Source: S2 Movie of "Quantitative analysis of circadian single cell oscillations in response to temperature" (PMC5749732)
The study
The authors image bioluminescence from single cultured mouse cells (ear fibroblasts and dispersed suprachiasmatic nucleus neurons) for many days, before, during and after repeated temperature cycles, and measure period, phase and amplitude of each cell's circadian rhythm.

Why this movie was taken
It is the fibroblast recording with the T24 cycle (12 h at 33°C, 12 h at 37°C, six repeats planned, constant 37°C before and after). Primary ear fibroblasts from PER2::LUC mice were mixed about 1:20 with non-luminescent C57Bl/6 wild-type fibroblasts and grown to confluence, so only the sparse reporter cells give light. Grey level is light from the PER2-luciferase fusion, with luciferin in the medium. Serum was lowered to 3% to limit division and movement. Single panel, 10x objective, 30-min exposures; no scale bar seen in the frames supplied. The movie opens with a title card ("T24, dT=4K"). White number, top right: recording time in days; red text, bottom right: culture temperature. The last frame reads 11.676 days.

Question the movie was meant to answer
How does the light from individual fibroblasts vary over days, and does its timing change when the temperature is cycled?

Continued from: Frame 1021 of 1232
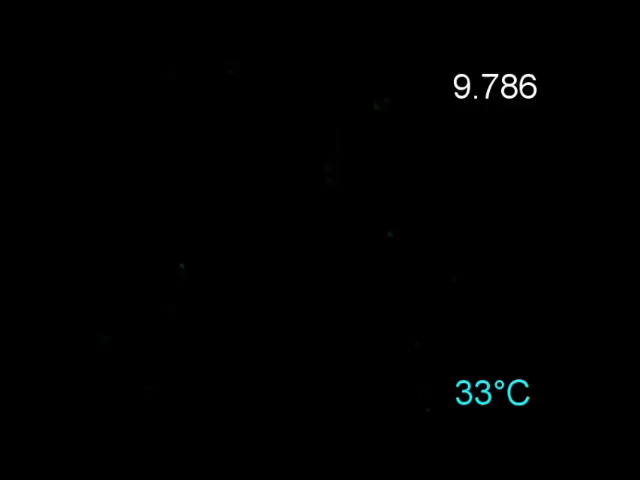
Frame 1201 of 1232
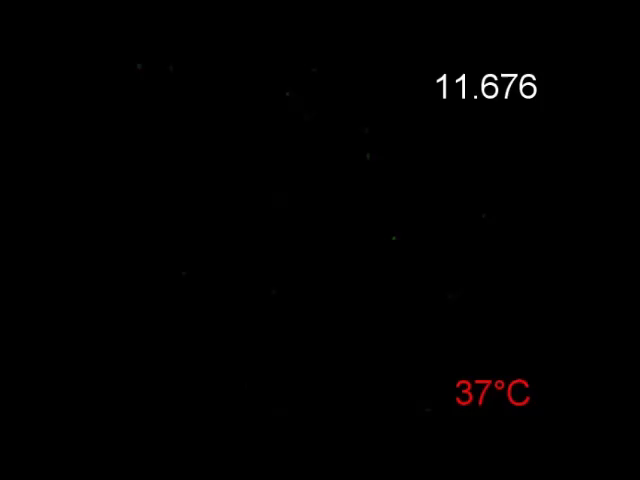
The fibroblasts' clocks have been released into constant 37°C, and many cells build up PER2 together without a temperature cue. The sixth and last cold phase ends at about 9.97 days and no later one appears. Brighter light is absent near 10.42, then upper-field cells, the left-hand pair and its lower neighbour, and a right-hand cell light up by 10.731. The pair and one upper cell are brightest near 10.95–11.0, and this is the strongest field-wide rise since the early cycles.

The next cooling would have been due near 10.5, so the low and the rise fall at much the same part of the cycle as those around the fourth and fifth coolings. The shared timing therefore outlasts the steps, which favours entrainment over a purely driven signal. A reset by the last warming step alone is less likely, since in other work a single 12 h warm pulse did not restart damped rat fibroblast rhythms whereas two cycles did (PMC3792033). One cycle is still thin evidence.

Alignment is loose: the right-hand cell peaks near 10.67 and is dark by 11.046, while the pair is still lit at 11.361 and faint by 11.676, when a few others glow weakly. Those others may be cells with later phases.

The recovery also shows that luciferin loss or cell death cannot fully explain the earlier dimness.

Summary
Each reporter fibroblast runs its own clock. From other work, CLOCK/BMAL1 drives *Per2*, PER2 builds up and helps repress its own gene, then is degraded. PER2::LUC light follows that protein. At constant 37°C (0.021 to 4.18 days), single cells brightened and dimmed roughly daily: a far-edge pair peaked near 0.65, 1.72 and 2.76. Distant cells were offset by up to about a quarter cycle, as expected for weak coupling (no coupling was found in a six-week study, PMC3315561), although the culture's total light also fell and recovered over the first two days, so a weak common phase may have been present.

Cooling began at 4.20 days and six cold phases followed, the last ending near 9.97. At the first step the left-hand cell was already brightening and the main group already dimming before the temperature changed. Around the fourth and fifth coolings brighter light was nearly absent (7.52; 8.44–8.57), a hint of partial alignment resting on few cells. After release, bright light was absent at 10.42 and many cells brightened together, strongest near 10.9. Light was low again around 11.68, and several cells, including an upper-field one, were brightening once more by 11.87–11.99, about a day later.

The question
The movie answers the question partly. It clearly shows that single cells' light varies over roughly a day and that their phases differ (frames 91–391). The opposite trends around the first cold phase (frames 391–541) began before cooling, so temperature does not simply set brightness. The best sign of a timing change is the grouped rise after release (frames 1081–1141), when the clearer peaks cluster more tightly than before the cycles, and which recurs weakly at the end. This favours entrainment over direct driving. The dark early-cold fields (frames 790 and 901) are weaker evidence, because the movie's compression drops faint light near those frames. It is not proved: exceptions persist, cell identities are uncertain, and only about two days were recorded after release. Each cycle spans about 1.05 days on the displayed clock, and the companion movie with the shorter cycle shows a similar excess of about 5%, so the clock may run slightly ahead of real time; absolute periods read from it are uncertain by that much. Tracked single-cell traces from the raw images are needed.

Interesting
1. Two fast changes at the left-hand site (bright at 2.12 and 2.63; 8.211 and about 8.75 days) are too close for one ordinary clock. Neighbours in different phases are probably contributing, perhaps after division or migration; a lower neighbour there clearly kept its own timing on days 6.5–8. I am moderately sure; a constitutive nuclear marker would allow tracking and reveal divisions.

2. Reporter cells started clustered (0.021 days), and upper-field cells sometimes rose and fell together. They may be sisters with inherited phase, or locally coupled. My confidence is low, since both are guesses. Lineage tracking before confluence, and comparing sisters with unrelated neighbours at equal distance, would separate these.

3. Peaks weakened greatly during the cycles, yet light partly recovered at 10.7–11.0. Luciferin loss or death cannot be the whole cause. Poor alignment, lower PER2 amplitude or lower luciferase activity in the cold could contribute; in other work luciferase in cells glows more on warming from 30 to 37°C (PMC5117186). I am moderately sure of the recovery, unsure of its cause. A constitutive luciferase control through the same cycles, plus luciferin replenishment with a mock-addition control, would test this.

